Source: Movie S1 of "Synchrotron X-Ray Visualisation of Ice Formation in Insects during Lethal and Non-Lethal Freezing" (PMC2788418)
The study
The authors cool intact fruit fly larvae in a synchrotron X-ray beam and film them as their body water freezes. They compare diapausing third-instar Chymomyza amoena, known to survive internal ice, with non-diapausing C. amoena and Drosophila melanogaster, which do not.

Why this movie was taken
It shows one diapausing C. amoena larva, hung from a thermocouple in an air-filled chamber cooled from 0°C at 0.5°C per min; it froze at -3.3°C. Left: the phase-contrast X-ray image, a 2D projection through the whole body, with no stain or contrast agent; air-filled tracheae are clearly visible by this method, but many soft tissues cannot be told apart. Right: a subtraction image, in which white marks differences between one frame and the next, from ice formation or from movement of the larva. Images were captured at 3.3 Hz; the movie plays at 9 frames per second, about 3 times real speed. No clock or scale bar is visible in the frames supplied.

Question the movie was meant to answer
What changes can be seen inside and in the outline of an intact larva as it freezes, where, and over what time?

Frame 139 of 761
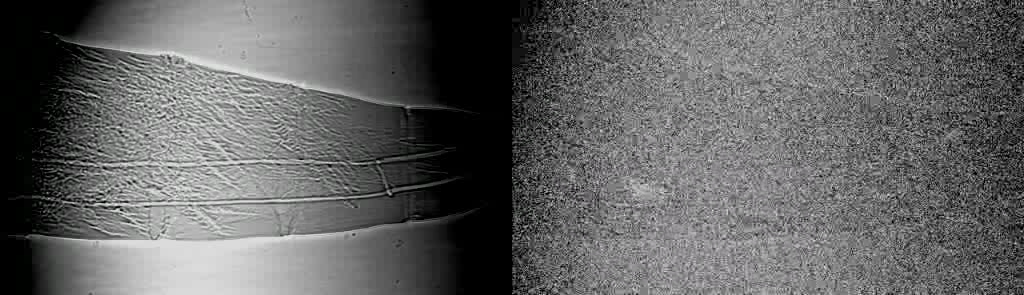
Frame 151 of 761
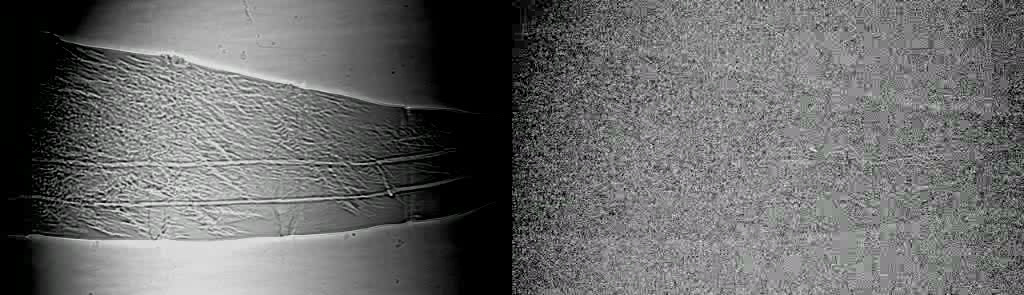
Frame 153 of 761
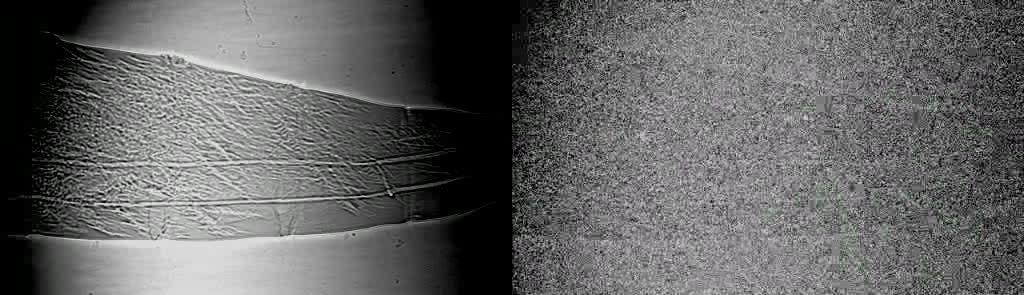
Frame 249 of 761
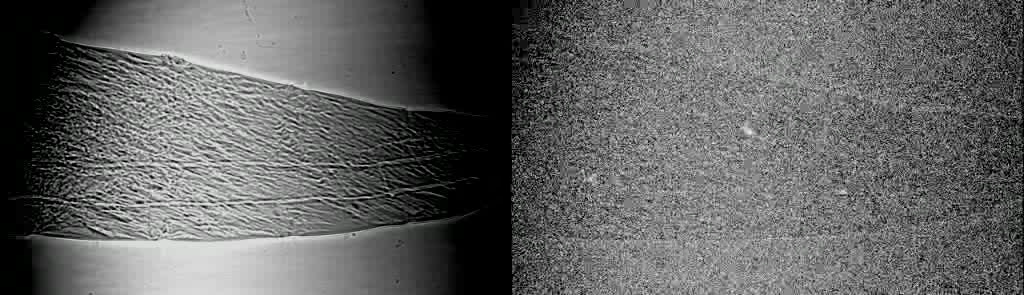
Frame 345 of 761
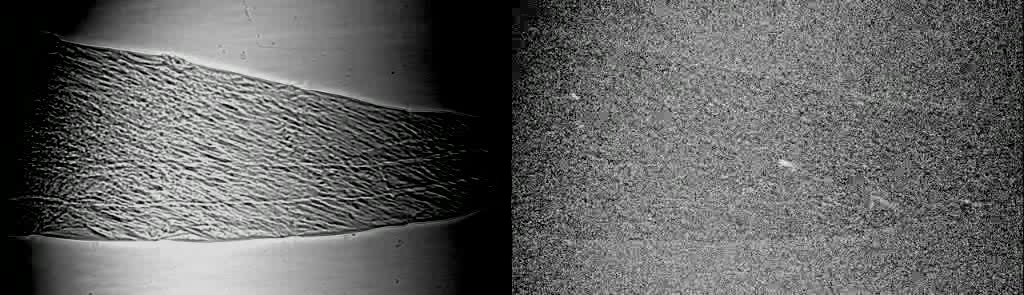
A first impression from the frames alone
Tissue changes abruptly for minutes after ice has crossed it, with neighbours firing in succession. Compact flashes continue long after the streak pattern looks settled, come in bursts, sometimes repeat at nearly the same site, and fall beside one another within about 2 seconds more often than chance (notes and summary). Cell-to-cell spread of intracellular ice is known from other tissues. If that happens here in a freeze-tolerant insect, it would matter, because intracellular ice is usually lethal. Trapped hemolymph pockets or stepwise crystal slip fit too, and projection cannot separate them.

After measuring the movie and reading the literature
Late flashes of freezing in insect larvae
After the first ice has spread through a fly larva, small patches inside it keep changing abruptly for more than two minutes, which the authors already reported as small fluid compartments freezing; we found no evidence that one patch sets off its neighbour, though we could not rule out that a few do.

What cannot be tested comes first: nothing here shows whether a flash is new ice, or lies inside a cell.

When this diapausing Chymomyza larva freezes, ice spreads through the body, and small patches then go on changing abruptly for more than two minutes. That is confirmed: 302 blobs from frame 100 on and no negative ones, with most activity over by frame 610 and stragglers to 743. Of 207 linked events, 146 last one kept frame. The X-ray panel supports this only weakly. Late footprints change more than their surroundings (1.43 against 1.11), but only 35% of 48 single blobs pass the control limit, and 8-9% in S2 and S3.

Neighbours firing in succession is not supported. Shuffling times over the whole movie gives an excess of close pairs, but a flash often breaks into pieces and the rate changes with time. With both handled, close pairs in different frames number 26 against 29.4 expected (p=0.81). S2, S3 and S4 also show none (p=0.12, 0.66, 0.77). Injected succession was found in 12 of 12 runs at 40 followers among 206 events, 3 of 12 at 20, and 0 of 12 at 10. Common succession is therefore excluded in S1; rare succession, or spread faster than the frames, is not. Bursts vanish after detrending, and repeats at one site are borderline.

Late flashes appear in all four high-temperature larvae, one each of S1-S4, both tolerant and intolerant. In S2 they do not dwindle before the film ends. S5 and S6 are too short to test.

The source paper already reports this. Figure 5 is devoted to isolated freezing events and its legend names Movies S1-S4. The text gives their sizes, calls them sporadic over a long period in S1 and S2, and reads them as small fluid compartments of uncertain nature. Figure 7 counts duration to the last one. All nine figures were viewed.

My reading is the authors': pockets of remaining liquid freeze separately (about 65%). Crystal slip or recrystallisation is a serious rival (about 27%): 63 of 68 elongated flashes follow the streak direction, although subtracting a streaked image may favour that, and S3 shows a half-pixel shift. Cell-to-cell spread, modelled in liver tissue from cell-array experiments, has no positive evidence here (about 5%). The result is ordinary and already in print; the added claim is not upheld.

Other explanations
(a) Slip, branching or recrystallisation of existing crystals: about 27%. For: 63 of 68 elongated flashes follow the streak direction, and S3 shows a half-pixel shift that raises the correlation from 0.895 to 0.937. Against: median best shift is 0 px in S1, S2 and S4; the alignment may come from the subtraction itself.
(b) Ice spreading from cell to cell: about 5%. For: known in cultured cells, and sizes overlap what the authors allow for fat-body or salivary-gland cells. Against: no succession in 4 of 4 movies, and S1 power excludes about 1 event in 5. Not excluded: rare spread, or spread faster than the frame interval.
(c) Single large cells freezing independently: included in the best explanation; cannot be separated.
(d) Codec or detector artefact for the flashes as a whole: about 3%. 0 negative against 371 positive blobs; a few very large blocky flashes are shaped by the codec.
Separate sub-claim: the apparent succession comes from split flashes and a changing rate, about 85%.

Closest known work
PMC2788418 (opened): the same movie, flashes, size, timing and fluid-compartment reading. Left over here: a test for succession, which came out negative, and the streak alignment, which may be a subtraction effect. PMC11252675 (opened at passages): liver-tissue model of intracellular ice, citing experiments on two- and four-cell arrays in which ice passes to neighbours; the proposed mechanism, in other cells, not seen here. PMC4000207 (only the abstract opening seen): a nematode that survives intracellular freezing, with electron microscopy that this movie lacks.

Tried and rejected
Seven detection settings for pairs: the excess with a whole-movie shuffle largely went away with a rate-preserving null and merging. Two settings kept an excess within 10-20 px or 10-30 px when same-frame pairs were counted (p from 0 to 0.04), which fits one flash in pieces. Injection test: power good at 40 of 206, poor at 20, none at 10. Burst test: negative. Repeat-site test: borderline. First raw test: weak. First rigid fit gave NaN in S1 and S3 and was replaced. One script failed and was redone.

